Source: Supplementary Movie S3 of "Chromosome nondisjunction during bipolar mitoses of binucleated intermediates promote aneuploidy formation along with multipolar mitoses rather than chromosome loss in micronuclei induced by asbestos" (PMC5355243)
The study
The authors film cultured human bronchial epithelial (HBEC) and mesothelial (MeT5A) cells with or without asbestos, follow individual cells through division, and in some experiments count chromosomes 8 and 12 afterwards by FISH.

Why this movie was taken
It is one of the example divisions of HBEC cells, an immortalised human line (hTERT and Cdk4), accompanying the part on asbestos and cell division. If it is S3, the cell followed starts with two nuclei. The cells were probably treated with chrysotile asbestos (2 µg/cm², added just before imaging and not washed out). Green is H2B-GFP, which labels chromatin; grey is DIC, which shows cell outlines. Single panel, ×20 objective. HBEC cells were imaged every 10 min for up to 48 h; no clock or scale bar is visible in the two frames seen, and the exact time span of this clip is not given.

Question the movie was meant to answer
How does the followed cell divide, and what cell or cells, with how many nuclei, are present afterwards?

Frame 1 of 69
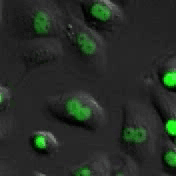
These are bronchial epithelial cells growing as a sparse, flat layer, with H2B-GFP built into the nucleosomes so that chromatin can be followed through division. Normally a cell with one nucleus replicates its DNA, condenses it, separates the sister chromatids on a bipolar spindle and cleaves into two cells with one nucleus each. When cleavage fails, both chromosome sets stay in one cytoplasm as two nuclei, usually with doubled DNA and extra centrosomes. At the next mitosis such a cell could pool its chromosomes on one bipolar spindle, split them among several poles, or fail to cleave again. In other work, long asbestos fibres trapped at the cleavage site can block cytokinesis; the film tests what division follows.

Most cells here are in interphase: their chromatin is diffuse, with dark holes in several nuclei that are probably nucleoli, and their bodies are spread. The central spindle-shaped cell holds two abutting chromatin masses within one outline, as does a flatter neighbour, so both are candidate binucleate cells, although a deeply lobed single nucleus would look similar at this resolution. A few cells have compact, brighter chromatin, including a small rounded one; they could be near mitosis, newly divided or dying. No fibre can be identified.

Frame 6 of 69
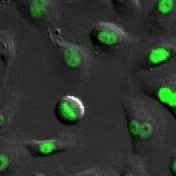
The central cell has entered mitosis and appears to have gathered the chromatin of both nuclei onto one metaphase plate. Its two chromatin masses condensed together, as expected when a shared cytoplasm exposes both nuclei to the same Cdk1 activity, and their staying distinct during condensation strengthens the binucleate reading. The cell pulled in its edges and rounded up, which gives the spindle room. The masses then merged into an irregular, cross-like cluster, presumably after envelope breakdown, and became a single bar, about 40 min in all if exposures are 10 min apart, because one frame here only repeats the one before. The cross could be ordinary congression or a brief multipolar stage before extra centrosomes clustered; the bar favours a bipolar spindle, but the poles are unlabelled.

The small rounded neighbour has spread, and its chromatin has loosened, so it was probably newly divided rather than dying or entering mitosis. The flatter two-lobed neighbour stays in interphase.

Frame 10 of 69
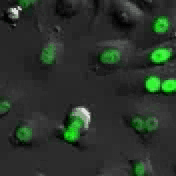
The central cell has held its chromosomes on one metaphase plate and is now probably starting anaphase. The single plate persisted for about 20 min, if exposures are 10 min apart, and swung through roughly 45° while the cell stayed rounded. That fits a spindle rocking in the cortex while the checkpoint waits for full kinetochore attachment, perhaps longer with a doubled chromosome load.

Meanwhile the small, spread neighbour crawled steadily toward it and is now pressed against or under it, so the dumbbell at this position is not simply two sister sets. The lower lobe lies where the neighbour's nucleus should have arrived, but it carries nearly half again the H2B-GFP signal that nucleus had alone, so some of the mitotic cell's own chromatin probably overlaps it. The rest is drawn out across the former plate, and the cell body has lost its round outline. Early anaphase fits best; a plate tipped on end remains possible.

The flatter neighbour's two chromatin discs now look separately bounded within one spread body, which strengthens the binucleate reading. Two very bright nuclei nearby have moved apart, but whether they share a cytoplasm is unclear.

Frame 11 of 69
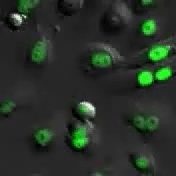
The central cell has probably separated its chromosomes into two sets and cleaved between them, so anaphase began during this interval or was just starting in the previous frame. One rounded daughter now stands apart with a small, compact chromatin mass, and a constriction separates it from a second body below. That body probably contains the sister chromatin as the upper lobe of the lower signal, while the brighter lower lobe is best read as the nucleus of the neighbour that crawled in. The overlap leaves open a lopsided split or a second daughter with two nuclei.

If frames are 10 min apart, the speed fits normal anaphase, with the spindle midzone directing RhoA and actomyosin to form a furrow. Two poles look likely, so the two nuclei's chromosomes were probably pooled and then shared. Furrowing is not abscission, however: a thin bridge could persist and the cells could still fuse back.

The flatter binucleate neighbour remains in interphase.

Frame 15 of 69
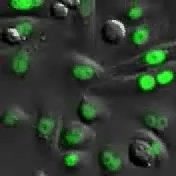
The binucleate cell has now resolved into two daughter bodies that are leaving mitosis, each apparently with one nucleus. The neighbour that had crawled against it moved off with its compact, brighter nucleus, already extending a lamella while both daughters were still round. Once the three nuclei stood apart, the two daughters carried almost equal H2B-GFP signal, together about what the metaphase plate held, and the neighbour kept roughly its own former amount. That argues strongly for a bipolar, roughly even split and against a three-way split or a daughter with two nuclei.

The daughters' chromatin then expanded into smooth, dimmer nuclei as their bodies flattened, as expected once falling Cdk1 activity lets chromatin decondense, envelopes reform and adhesions regrow. Each nucleus may hold about twice the normal DNA, but this signal is too coarse to prove that or to show errors of single chromosomes. The furrow has closed in without proof of abscission; the daughters remain close, so a thin bridge could persist.

The flatter binucleate neighbour stays in interphase. A cell without H2B-GFP signal has rounded up nearby, perhaps for mitosis or detachment.

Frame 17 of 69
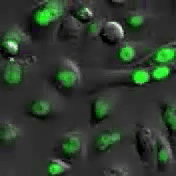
The two daughters have moved further apart over this interval, from about 1.6 to 2.5 nuclear diameters between centres, each still carrying a single rounded interphase nucleus. As cells leave mitosis, regrown adhesions let each crawl in its own direction and pull on any remaining link. No chromatin strand joins them, but a thin bridge without chromatin would be hard to see, and distance alone does not show abscission: in this study's example of cytokinesis failure in a mononucleate cell, the daughters also crawled several nuclear diameters apart on a thin strand before their nuclei came back together. So far there are two mononucleate bodies, presumably with roughly doubled DNA each, that may or may not be severed.

Nearby, another cell has drawn its two-lobed chromatin into a thick body with a narrower arm as it shifted position. The chromatin stays dim and uncondensed, so this is not anaphase; probably a lobed or paired nucleus is being deformed as the cell crawls. The flatter binucleate neighbour has reached the edge of view without entering mitosis. The cell without H2B-GFP stays round and uncleaved, which still does not separate mitosis from detachment.

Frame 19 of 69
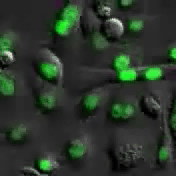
The two daughters have stopped moving apart: their nuclei stay about 2.5 to 2.7 nuclear diameters from each other while each remains single, rounded and in interphase. The stall could mean that their crawling has simply slowed, or that a remaining link between them holds; no chromatin strand or clear cytoplasmic bridge is visible, so abscission remains unproven.

Another cell, which was already in interphase before the division and is not a daughter, has spread a broad, curved lamella, and a second such cell's nucleus has come close to its edge. Those nuclei started well apart, so this is probably contact or overlap rather than fusion or a new binucleate cell.

The two-lobed cell travelled quickly, and its narrow chromatin arm filled out into two similar, side-by-side lobes with dark, probably nucleolar, spots. This reversal supports mechanical deformation during crawling, presumably through cytoskeletal forces on the nucleus, and makes a binucleate or deeply bilobed state more likely.

The two very bright nuclei have spaced out along one narrow track while a third moved against one of them; who shares cytoplasm is unclear. The rounded cell without H2B-GFP is still uncleaved, and a granular, unlabelled cell has come into view, possibly stressed or dying.

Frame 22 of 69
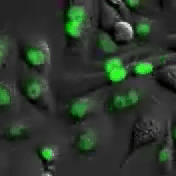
The two daughters have turned back toward each other: the gap between their nuclei falls from about 2.7 to 1.8 nuclear diameters, each nucleus still single and in interphase. Reversal after a stall is what a retained cytoplasmic bridge would produce as it shortens, but two severed cells can also crawl back by chance, and no bridge can be made out between them here.

The unrelated cell with the curved lamella has drawn much of it in while moving away. The cell beside it travels the same way at similar spacing and now trails its own narrow rear, which favours two adherent or overlapping cells, though their boundary is not clear.

The two-lobed cell's chromatin has pulled into two rounded masses with only a thin waist, with dark, probably nucleolar, spots visible in at least one. It remains dim, so this is not anaphase, and a binucleate state becomes more likely.

The granular unlabelled cell has crawled forward and drawn out a long tail. This weakens my suggestion that it was dying: it is attached and motile, and its granules could be vesicles or internalised material. The rounded unlabelled cell remains uncleaved.

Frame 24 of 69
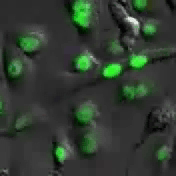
The two daughters keep closing on each other, their nuclei now about one and a half nuclear diameters apart, and a short refractile ridge has appeared in the gap between their bodies. The ridge could be the remnant of a cytoplasmic bridge with its midbody, or merely two cell edges meeting. Both nuclei stay in interphase and neither re-enters mitosis, so this movement belongs to the late stage of cytokinesis or to later crawling, not to a new division.

The unrelated pair, the cell that had the curved lamella and the one beside it, keep travelling together, each nucleus intact, and the companion has drawn in its narrow rear, as a crawling cell does when it releases its rear adhesions.

The third bright nucleus has pulled clear of the pair it overlapped, with its own cell edge beside it, so that was a cell passing over or under, not a new multinucleate cell. The remaining two very bright nuclei moved together at nearly constant spacing, which fits either one elongated cytoplasm or two tethered cells.

The rounded unlabelled cell has abruptly lost its smooth outline and pushed out a lobe. This could be respreading, blebbing or an uneven cleavage; without chromatin signal, the film cannot yet say which.

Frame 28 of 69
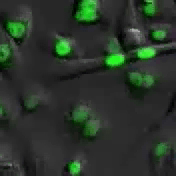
The two daughters have come back together: their nuclei close from about one and a half nuclear diameters to contact, each staying rounded, and the gap between their bodies disappears. The most likely process is late failure of cytokinesis, in which an unsevered bridge widens and the two bodies flow back into one cytoplasm. Human hepatocytes do this when the membrane loses its anchorage to the midbody, 0.5 to 2.5 h after furrowing (PMC11090133); here it comes about 2.3 h after cleavage was first seen, if exposures are 10 min apart. No membrane marker is present, so two sister cells pressed tightly together remain possible. No cell in view enters mitosis.

The unlabelled cell quickly drew its lobed body back into one smooth mass behind a long process, then shifted and began to flatten. Uneven cleavage is now unlikely; transient protrusion during crawling or respreading fits better. Next to it, a dim nucleus became wedge-shaped and met one very bright nucleus, probably by squeezing or overlap.

The two very bright nuclei have steadily widened their gap along their narrow track, so a constant spacing no longer argues for a shared cytoplasm. The two-lobed cell now looks more clearly binucleate.

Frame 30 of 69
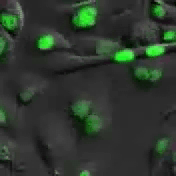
The daughters' nuclei now stay together and move as one, without changing spacing or orientation, which favours one shared cytoplasm, though tightly adherent sisters would do the same. No labelled cell in view enters mitosis.

The rounded unlabelled cell respreads. It loses its smooth, refractile rim within one frame and becomes a broad, granular, low-contrast body, as expected when adhesions regrow and cortical tension falls. This argues against permanent detachment. No cleavage was seen, but without chromatin signal an earlier mitosis that failed cannot be excluded.

As that cell flattens, the wedge-shaped dim nucleus beside it broadens, looks fainter and shifts away. This supports squeezing, since the same H2B-GFP spread over a wider, flatter nucleus gives less signal per area.

The two very bright nuclei also slide together, so their gap has stopped widening. The two-lobed cell keeps both nuclei while crawling.

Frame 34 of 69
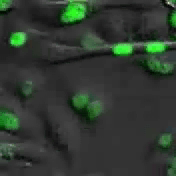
The two daughter nuclei pivot together by about 20° and draw slightly closer, with no border visible between them. Turning as a unit fits two nuclei in one cytoplasm, so a rejoined, binucleate cell gains support, although tightly adherent sisters remain possible. No labelled cell enters mitosis; the other cells keep crawling, and their nuclei deform as they go.

The two-lobed cell's chromatin bends within about one frame from two rounded lobes into a nearly continuous, spotted crescent beside the bright-nuclei track. It stays uncondensed, so this is probably nuclear deformation. My earlier reading of this cell as clearly binucleate was too confident: one deeply lobed nucleus fits equally well, as would two pressed nuclei.

A bright-nucleus cell crawls away from the others, its broad rear lamella narrowing into a tail, as expected when rear adhesions release. The unlabelled cell has flattened further into a thin sheet, supporting respreading. The wedge-shaped nucleus tapers toward the track again, probably under renewed stretch or squeezing.

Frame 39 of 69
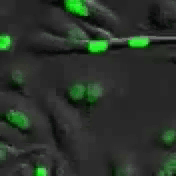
The two daughter nuclei keep turning as a pair, while no labelled cell in view enters mitosis. They swing by roughly a third of a right angle, mostly in the first two or three frames, then sit side by side at nearly unchanged spacing, each staying rounded with a narrow cleft between. Microtubules and motors could turn two nuclei in one cytoplasm this way, so the reading that the daughters have rejoined as a binucleate cell gains further support. Two tightly adherent sisters rotating together remain possible, since no outline is clear.

The two very bright nuclei slide along their track and their gap widens again, so the earlier pause was temporary. A taut cell edge now meets the track between them, and the stretch there kinks slightly, suggesting that neighbouring cells pull on it. The wedge-shaped dim nucleus travels with the nearer one. The two-lobed cell has left view, so whether it holds one nucleus or two stays unresolved.

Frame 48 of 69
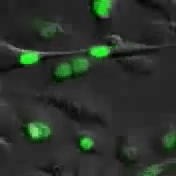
The rejoined daughters' nuclei travel toward the track of the two very bright nuclei, turning together through a further third of a right angle or so and staying in contact, so one binucleate cell remains the best reading though no membrane marker proves it. No labelled cell in view shows clear chromosome segregation.

The two very bright nuclei pull steadily apart, to well over half again their earlier spacing. Cytoplasm broadens at both outer ends and stays a taut, thin strand between them. That fits two cells crawling in opposite directions with linked tails, or one binucleate cell being stretched toward splitting by traction; the strand carries no visible chromatin.

The neighbour whose edge met this track appears to let go late in the interval: its taut edges vanish within about two frames, leaving a curled, refractile remnant beside one bright nucleus, as released adhesions and contractile recoil would produce. The dim, wedge-shaped nucleus also comes away from the track.

A compact, refractile body comes to overlap another nucleus; it may be a dying cell or fragment, so the two-part signal there should not be read as anaphase.

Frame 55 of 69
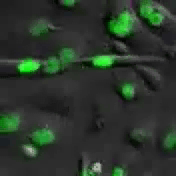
The rejoined daughters' nuclei now cross the taut strand between the two very bright nuclei without being separated. They approach it side by side; the leading nucleus looks dented and fainter where they meet, then emerges rounded on the far side within about one frame while its partner stays close. Their cell therefore probably slides under or over the strand, whose tension briefly presses on the nucleus. Staying paired through this crossing strengthens the reading that the two nuclei share one cytoplasm, since two separate cells would more easily part there; tightly adherent sisters are still not excluded.

The very bright nuclei separate only slightly further, then stall, so traction has not visibly broken their strand. The curled remnant comes free of it, supporting release by the neighbour.

The refractile body moves off the nucleus it overlapped, leaving one interphase nucleus and confirming that this was not anaphase. Above the track, a bright nucleus becomes notched and another two-lobed one enters view. Their joined lobes, with dark spots in the latter, favour lobed or paired interphase nuclei over chromosome segregation.

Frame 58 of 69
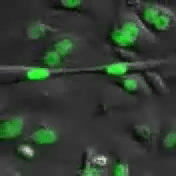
The rejoined daughters' nuclei finish crossing the taut strand and come out together on its far side. The trailing nucleus, faint where it overlapped the strand, regains a rounded shape, stronger H2B-GFP signal and a dark, probably nucleolar, spot. This supports brief flattening or squeezing without lasting damage. Their spacing barely changes, so one shared cytoplasm remains favoured, although no outline rules out two adherent sisters.

The strand itself also swings the opposite way as both very bright nuclei slide along together, so the pair's own crawling did only part of the crossing. The strand stays intact and lengthens slightly, without visible chromatin.

A smaller single-nucleus cell approaches one bright nucleus and now presses against its cell, probably by contact rather than fusion. The notched bright nucleus shows two clearer lobes but stays uncondensed, so it is bilobed or paired rather than dividing. No labelled cell enters mitosis.

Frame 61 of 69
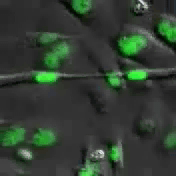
The smaller single-nucleus cell keeps crawling past the bright nucleus it had pressed against, moving opposite to it and ending up across the strand, where its nucleus is fainter and angular on that side. Its nucleus stays distinct throughout, which supports contact and overlap rather than fusion. The ridge behind it shrinks to small remnants, probably as its rear adhesions release.

The two very bright nuclei separate again, mainly because that bright nucleus advances faster. The strand thins without breaking and shows no chromatin, consistent with unequal traction along it; whether they share a cytoplasm remains open.

The rejoined daughters' nuclei stay in contact and press slightly closer while a neighbouring dim nucleus draws up to them, flattening along a thin, taut edge as if stretched by its cytoskeleton. This is probably contact, not a third nucleus joining them. The notched bright nucleus becomes more compact without condensing, which favours deformation of a lobed or paired interphase nucleus. No labelled cell shows mitosis.

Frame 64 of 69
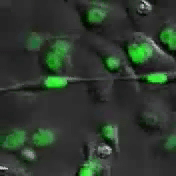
The smaller single-nucleus cell slips clear of the taut strand. Its nucleus straddled the strand, angular and unevenly bright, but now sits wholly to one side, rounded and evenly labelled with H2B-GFP. As when the rejoined daughters' nuclei crossed, this fits brief squeezing and elastic recovery as a cell passes over or under the strand, and it further weakens fusion.

The two very bright nuclei slide the same way, with the leading one faster, so the strand lengthens by roughly a tenth. It stays intact without visible chromatin, and shared cytoplasm remains unproven.

The dim nucleus that had drawn up to the daughters' pair moves away, rounding abruptly within the last frame as its taut edge fades. This probably reflects released tension and confirms contact, not a third nucleus joining. The pair itself keeps its close spacing while that visitor leaves, so a binucleate cell stays the favoured outcome of the division. No labelled cell shows mitosis.

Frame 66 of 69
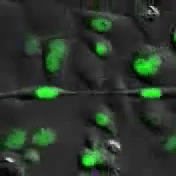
Cell crawling and traction still dominate, and no labelled cell shows mitosis. The taut strand carrying the two very bright nuclei shifts sideways and swings as one end moves first and the other catches up. It lengthens only slightly and stays intact without visible chromatin, so its two cell bodies remain mechanically coupled, whether or not they share a cytoplasm.

The rejoined daughters' nuclei turn a little further together and lie pressed end to end with only a shallow waist between them, both uncondensed. They behave as two nuclei of one interphase cell, though the shared membrane itself cannot be seen.

The notched bright nucleus moves toward the strand as the refractile edge of its cell flattens and fades, probably because tension there relaxes. Its notch reopens within the last frame while the H2B-GFP-labelled chromatin stays uncondensed, supporting reversible deformation of a lobed or paired interphase nucleus.

The small nucleus keeps moving away from the strand and comes close to another interphase nucleus with a dark, probably nucleolar, spot. Both remain distinct, so this is proximity, not evidence of fusion.

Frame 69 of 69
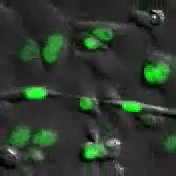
No labelled cell enters mitosis in these last frames; the cells keep crawling, and the two very bright nuclei draw closer by about 8%. The strand tilts as the faster nucleus moves toward its partner, so its lengthening has reversed. A second small nucleus now meets the strand, hiding part of it; the visible segments stay aligned without recoiling, so it probably remains intact, though its continuity cannot be traced.

The other small nucleus moves up against the spotted interphase nucleus. They differ in brightness and stay distinct, and they started well apart, so contact or overlap is likelier than fusion. The notched bright nucleus becomes more compact with a shallower notch, again fitting reversible deformation.

The followed cell's two nuclei are still paired at the end. A probably binucleate cell pooled its chromosomes on one plate, split them about evenly between two poles, furrowed and formed two bodies that crawled apart; these then came back together, and their nuclei have stayed in contact for over half of the film. The best answer is therefore failed cytokinesis after a bipolar mitosis, leaving one binucleate cell, with roughly doubled DNA per nucleus presumed. Without a membrane marker, fused cytoplasm is inferred, and ploidy and correct segregation remain unmeasured.

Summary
A binucleate cell keeps two nuclei in one cytoplasm, so shared Cdk1 activity can bring both into mitosis together and one spindle can pool their chromosomes. The followed cell probably did this. Every sixth frame repeats the one before, so times count only distinct exposures and assume 10 min between them. The two chromatin masses condensed and merged into one plate by about 40 min (frame 6). The plate turned and held until about 60 min, probably awaiting checkpoint release, and anaphase probably began by about 70 min (frame 10). The cell had furrowed by about 80 min (frame 11), and one exposure later its two daughters carried nearly equal H2B-GFP signal.

The daughters respread with one decondensed nucleus each and crawled up to about 2.7 nuclear diameters apart by about 150 min (frame 19). They then turned back, and by about 220 min (frame 28) their nuclei touched. The two nuclei stayed in contact to the end, about 5 h 40 min more, turning as a pair and crossing another cell's taut strand without parting. Other cells crawled, pulled on one another and deformed their nuclei.

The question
The cell divided its chromosomes but probably failed to divide its body. A probably binucleate cell pooled its chromosomes on one plate, underwent a bipolar mitosis with a roughly even split (frames 6–12), furrowed into two mononucleate bodies (frames 11–15) and then rejoined, leaving one cell with two nuclei (frames 28–69). Both daughters can be followed throughout. This agrees with the supplement's description of movie S3, cytokinesis failure in bipolar mitosis of one binucleated cell generating one binucleated cell, and the neighbouring files match S1, S2 and S4.

The equal signals and the departure of the overlapping neighbour make a multipolar split unlikely. The shared cytoplasm is inferred from lasting contact and joint movement, since no membrane is labelled. Roughly doubled DNA per nucleus is presumed. The film shows neither single-chromosome errors nor asbestos's effect.

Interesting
1. The daughters rejoined late, after spreading well apart. In this study's S2 movie a visible strand linked daughters before they rejoined; here no bridge was resolved, only a ridge between the bodies just before contact (frames 23–24). Human hepatocytes regress their furrows 0.5 to 2.5 h after furrowing, when membrane anchorage to the midbody is lost (PMC11090133), and long nanotube fibres lodged in the contractile ring also undo cleavage (PMC4910772). The rejoining is clear; its cause is not. Label membrane, anillin, citron kinase and fibres, and cut the bridge by laser to see whether the daughters still return.

2. The condensing chromatin passed through a cross-like cluster before forming one plate. Extra centrosomes may have formed a brief multipolar spindle and then clustered, as tetraploid cells with working p53 usually manage (PMC3208627), which could leave merotelic attachments. Low confidence, since poles are unlabelled. Image centrin and tubulin at 1–2 min intervals, inhibit the clustering motor HSET and count chromosomes afterwards.

3. Two very bright nuclei pulled far apart along one taut strand that persisted for hours without visible chromatin (frames 39–66), and nuclei crossing it were briefly dented. It could be an unsevered bridge, linked tails or one binucleate cell being stretched apart; like the followed daughters, its ends might yet rejoin. Label membrane, tubulin and midbody proteins, and test continuity by photoactivating a cytoplasmic dye on one side.

